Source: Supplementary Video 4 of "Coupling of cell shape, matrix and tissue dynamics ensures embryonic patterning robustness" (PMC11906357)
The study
The authors combine live imaging, cell tracking, perturbations and simulations to study how two mixed cell types of the mouse blastocyst's inner cell mass, epiblast (EPI) and primitive endoderm (PrE), become arranged as the blastocyst develops.

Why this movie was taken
To see the shape and position of single cells in an intact blastocyst, each fluorescent embryo was aggregated with two wild-type embryos at the 8-cell stage, giving a large (3×) blastocyst with only some cells labelled. Labelled cells carry membrane tdTomato (magenta) and the PrE-fate reporter Pdgfra H2B-GFP (green, nuclear). The cell of interest was assigned as EPI because its nuclear GFP is low; no mark points to it in the frames shown. No drug is mentioned. Left panel: fluorescence; right panel: the same view merged with brightfield. Confocal stacks were taken every 20 min; the printed clock (h:min) runs from 00:00 (stage E3.5 + 3 h) to 06:40. Scale bar 20 µm.

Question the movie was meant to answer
How do the shape and position of an EPI cell behave over these hours?

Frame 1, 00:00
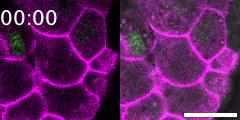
The inner cell mass of this mouse blastocyst is still a mixture of two sister lineages: EPI, which will form the fetus, and PrE, which will become an epithelium lining the fluid-filled cavity. From other work, FGF signalling biases cells toward PrE, which switch on Pdgfra. By about E4.5, PrE cells cover the cavity surface and EPI cells lie beneath. Directed movement, greater surface fluctuations in PrE (one study found static differences in adhesion and tension too small; PMC8896887) and polarity that holds PrE at the fluid may all contribute. The test here is what an EPI cell does meanwhile: whether it stays put, changes shape, or gains or loses contact with its neighbours.

The wider view of the same embryo (Supplementary Video 3) sets the directions: the cavity lies beyond the Pdgfra-reporter cell, and the dark space on the opposite side is the embryo's outer, trophectoderm side. The nucleus with clear reporter, probably PrE, is therefore already on the cavity side, although unlabelled tissue still separates it from the fluid. Between it and the outer margin, a large reporter-low cell, about 22 by 17 µm and probably the EPI cell of interest, is enclosed by neighbours in this plane. On its outer side sit a polygonal neighbour with faint reporter and two small tdTomato-rich profiles, which could be labelled trophectoderm cells, protrusions or the edges of cells centred in another plane.

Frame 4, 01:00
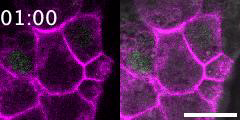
The inner cell mass is remodelling its contacts without yet sorting: no followed cell changes layer during this hour. The reporter-low cell, the probable EPI cell, is deforming in place. From 00:20 it lengthens by about 1 µm parallel to the outer margin, while its contact with the upper neighbour goes from nearly flat to bowed inward. Its edge against the upper small profile grows from almost a point to a short, straight junction. It therefore abuts the outer profiles more broadly, and they still cover it on its trophectoderm side.

Such gradual changes probably reflect shifting balances of actomyosin tension and adhesion between neighbours, although cell movement through the optical plane could contribute. The outer neighbour with faint reporter also squares off but keeps its free side. On the cavity side, the Pdgfra-reporter nucleus comes closer to the large cell, from about 19 µm between centres at 00:20 to 14 µm at 01:00, so this pair is not yet separating. The small profiles persist for the whole hour, so they are unlikely to be short-lived blebs.

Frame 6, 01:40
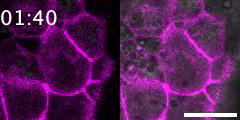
The probable EPI cell is remaking its contacts while staying enclosed. By 01:20 its broad, bowed contact with the upper neighbour is gone from this plane, and that end tapers to a narrow, rounded tip. Its wider end then presses outward, toward the trophectoderm and away from the cavity: between 01:20 and 01:40 its junction with the upper small profile lengthens from about 6.5 to 8 µm and gains on the outer margin, so the profile becomes slightly thinner (about 7.2 to 6.4 µm). The cell is still covered.

This polarised shape could reflect higher cortical tension at the tapering end and yielding contacts at the wider one. That is not established: the cavity-side membranes blur and several neighbours change together, so a tilt or shift through the optical plane probably contributes. The same shift explains the fading Pdgfra-reporter nucleus, because a neighbouring plane of the same embryo (Supplementary Video 5) still shows it at 01:20; reporter loss is not supported. The sharp contact with the faint-reporter outer neighbour persists, so the two remain neighbours.

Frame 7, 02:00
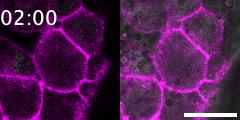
The probable EPI cell is becoming plumper and more evenly rounded without changing its depth. Its length falls from about 25 to 23 µm while its width grows from 18 to 19 µm. Its cavity-side edge, blurred at 01:40, is now a smooth outward curve, and its tapered end has broadened to a blunt one. Its junctions with the outer neighbour and both small profiles persist, and the upper profile keeps nearly the same thickness, about 6.5–7 µm, so the pressing toward the trophectoderm side has paused.

Cortical tension drawing in the tapered end could produce this rounding, but the sharper cavity-side membranes suggest a change in optical plane as well. The tapered shape was therefore transient or partly a sectioning effect, and is weak evidence for a polarised move. Rounding before division is possible, but the straight contact with the outer neighbour gives it no support.

Pdgfra reporter signal is somewhat clearer in the adjacent cavity-side cell, as expected if its nucleus is returning to the plane rather than regaining expression.

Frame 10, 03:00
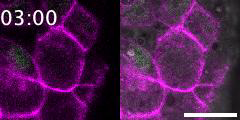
The probable EPI cell is rounding and then becoming angular again beneath its outer neighbours. Its aspect ratio falls from about 1.23 at 02:20 to 1.16 at 02:40, then rises to 1.31 at 03:00. By 02:40 its straight contact with the faint-reporter outer neighbour has bowed outward. By 03:00 this junction has shortened by roughly a fifth as the neighbour narrows, while the EPI cell's outer side slants inward, leaving the upper small profile up to 2 µm thicker. Its earlier pressing toward the trophectoderm side has partly reversed.

An outward bow suggests higher pressure or cortical tension in the EPI cell than in its neighbour, though a tilted plane could contribute. No cleavage furrow follows in this hour, so fluctuating actomyosin tension probably fits better than rounding for division.

Pdgfra reporter is plainly visible in the adjacent cavity-side nucleus from 02:20, so that probable PrE cell keeps expression, and its earlier fading was focal. Its nucleus stays about 14–15 µm from the EPI cell's centre, so the two cells are still close neighbours.

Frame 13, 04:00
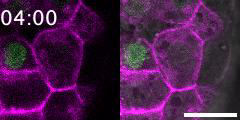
The probable EPI cell is losing its labelled cover toward the trophectoderm and becoming wedge-shaped, yet it does not move outward. The upper tdTomato-marked profile and its side junction fade by 03:20 and are gone by 03:40. Brightfield then shows a thin, domed outline over the same side; in the wider view of this embryo (Supplementary Video 3) it lies on the outer margin, so it is probably an unlabelled, wild-type trophectoderm cell bulging outward. The loss of cover therefore does not expose the EPI cell to the cavity.

Between 03:00 and 04:00 the cell's contact with the faint-reporter outer neighbour shortens steadily from about 14 to 9 µm, and its end toward the lower neighbour narrows to a short, straight junction. The lower cavity-side cell meanwhile gains a longer contact along its flank. Neighbours regaining contact area, or tension shortening particular junctions, could produce this wedge; no furrow appears.

The probable PrE nucleus goes from dim to round and strongly Pdgfra-positive between 03:20 and 03:40. A neighbouring plane (Supplementary Video 3) already shows it bright at 03:00 and 03:20, so this is a focal shift, which probably exaggerates the reshaping too. By 04:00 the nucleus is about 17 µm from the EPI cell's centre, a first slight separation on the cavity side.

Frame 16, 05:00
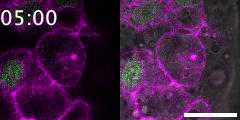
The probable EPI cell rounds up, loses much of its neighbour contact and briefly contains a large membrane-bound compartment. A diffuse tdTomato patch at 04:20 is followed by a sharp ring about 9 µm across at 04:40; by 05:00 only a bright spot about 2 µm wide and some haze remain. A neighbouring plane at 04:40 (Supplementary Video 3) shows a smaller ring inside the same cell, so this is probably a rounded body: a large vacuole or an inpocketing of plasma membrane that then collapses or leaves the plane. A neighbour's protrusion in section remains possible.

The short, straight junction with the faint-reporter outer neighbour shrinks to a point at 04:20, and a dark gap opens at 04:40, while the contact with the lower cavity-side cell persists. At 05:00 a small membrane contact with the outer neighbours is visible again, and the neighbour's own profile has dwindled, so this is a strong reduction of contact, partly through its leaving the plane, rather than proven detachment. Weaker attachment lets cortical tension round the cell, which probably explains its domed outer side. No furrow appears, and the cell keeps its depth, about 25 µm inside the embryo's outer rim. The probable PrE cell keeps its reporter, and its nucleus is now about 19 µm from the EPI cell's centre.

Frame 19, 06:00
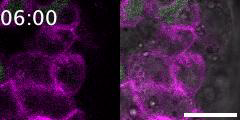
The probable EPI cell very likely divides. By 05:20 it is an almost perfect sphere about 20 µm across, touching its neighbours over short stretches, as expected when mitotic cortical tension rises and adhesion yields (PMC7423972). Its weak Pdgfra H2B-GFP, diffuse or absent from the plane before, is now gathered into a compact bar about 10 by 5 µm, probably condensed chromatin near metaphase; a tightly packed interphase nucleus is the alternative. By 05:40 two smaller tdTomato-bounded profiles, roughly 8–15 µm across, occupy the sphere's place, lined up almost perpendicular to that bar. Cytokinesis would have finished between frames: no furrow is visible and the focal plane also shifts. The contact loss and rounding from 04:20 were probably the approach to mitosis.

By 06:00 the lower presumed daughter presses along its cavity-side neighbour through a thicker, tdTomato-rich junction, while the upper lies flattened beneath the neighbour above, suggesting renewed adhesion. The division ran roughly parallel to the outer margin, so both stay on the trophectoderm side, away from the cavity. The probable PrE cell slips out of this view because it is further toward the cavity; the reporter-positive nucleus at the edge at 06:00 is the same one. At 05:20 the wider view (Supplementary Video 3) shows it about 24 µm from the EPI cell's centre, its cell extending to the cavity boundary.

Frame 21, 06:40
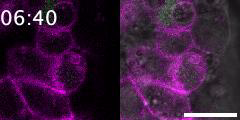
The two presumed daughters are settling in as separate cells, staying side by side on the trophectoderm side of the inner cell mass. The upper one fills out from its flattened shape, keeping a broad junction with the neighbour above, while the lower one becomes rounder yet holds a tdTomato-rich contact with its cavity-side neighbour. That fits adhesion returning as mitotic tension falls. Both are reporter-low and broadly similar in size by 06:40, which fits EPI sisters but does not prove it.

The lower cell gains a bright tdTomato patch on its outer side at 06:20, then a ring about 4 µm across at 06:40. This repeats, on a smaller scale, the earlier patch-then-ring sequence, making an internalised membrane or vacuole somewhat likelier, though a protrusion cut in section remains possible.

Across the movie, the probable EPI cell and its presumed progeny change shape repeatedly but keep their depth, about 23–28 µm from the embryo's outer rim. Movement along the rim cannot be judged here, because the view is recentred on them. The probable PrE nucleus meanwhile goes from about 14 µm away at 01:00 to nearly 30 µm from the midpoint of the daughters, and in the wider view (Supplementary Video 3) its cell now borders the cavity. This pair has therefore separated in the expected direction, although sorting of the whole tissue is not shown.

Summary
In the inner cell mass, EPI and PrE start out mixed. From other work, sorting can involve PrE movement, greater surface fluctuations in PrE (PMC8896887) and polarity at the fluid surface. This movie follows a reporter-low, probable EPI cell lying between a Pdgfra-reporter cell on the cavity side and the trophectoderm side of the embryo, as the wider view (Supplementary Video 3) shows. It lengthens by 01:00, tapers and presses outward by 01:40, becomes rounder by 02:00 and 02:40 and angular by 03:00. Between 03:00 and 04:40 it loses labelled cover on its outer side and most of its contact with the outer neighbour. It becomes nearly spherical by 05:20 with its weak H2B-GFP gathered into a bar, and two smaller reporter-low profiles lie there from 05:40, lined up nearly perpendicular to the bar. Division is therefore very likely, though no furrow was caught. Shifting balances of cortical tension and adhesion could drive both phases, but focal shifts contribute. The probable PrE cell keeps its reporter, draws away and reaches the cavity boundary, so this pair separates in the expected direction.

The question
The movie answers this largely for one cell. The probable EPI cell changes shape repeatedly: it is polygonal at 00:00, tapered at 01:40, most compact at 02:40, wedge-shaped at 04:00 and spherical at 05:20. Its outline stays mostly smooth, with no sustained protrusion that clearly belongs to it. It keeps its depth, about 23–28 µm from the embryo's outer rim, and shows no migration toward the cavity; movement along the rim cannot be judged because the view is recentred on the cell. The probable PrE cell of the same embryo (Supplementary Video 5) offers a contrast: its outline becomes irregular and pointed, and its nucleus moves from about 14 µm from the EPI cell at 01:00 to nearly 30 µm from the daughters' midpoint at 06:40. One cell of each type, focal shifts and the unmarked target limit how far this generalises.

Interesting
First, the cell contains a tdTomato-marked ring at 04:40 and a bright spot at 05:00, and a presumed daughter has a smaller ring at 06:40. These could be vacuoles, internalised membrane or a neighbour's protrusion in section. Confidence is low to moderate; finer z-stacks with a fluid-phase dye and an endosomal marker would distinguish them.

Second, the cell's contact with its outer neighbour dwindles from 03:00 to almost nothing by 04:40, before the near-perfect rounding at 05:20. In other cells, mitotic entry lowers adhesion and raises cortical tension (PMC7423972), so it may offer a chance to change neighbours. I am fairly confident of the reduced contact in this plane, less so of the cause, because the neighbour also leaves the plane. Labelled chromatin, myosin and E-cadherin, with and without mitotic block, would test it.

Third, the two presumed daughters lie side by side along the outer margin, so an EPI division might preserve depth while PrE cells do the moving. Confidence is moderate for this division but low as a rule; faster nuclear tracking of many divisions, measuring spindle angle and daughter depth, would test it.

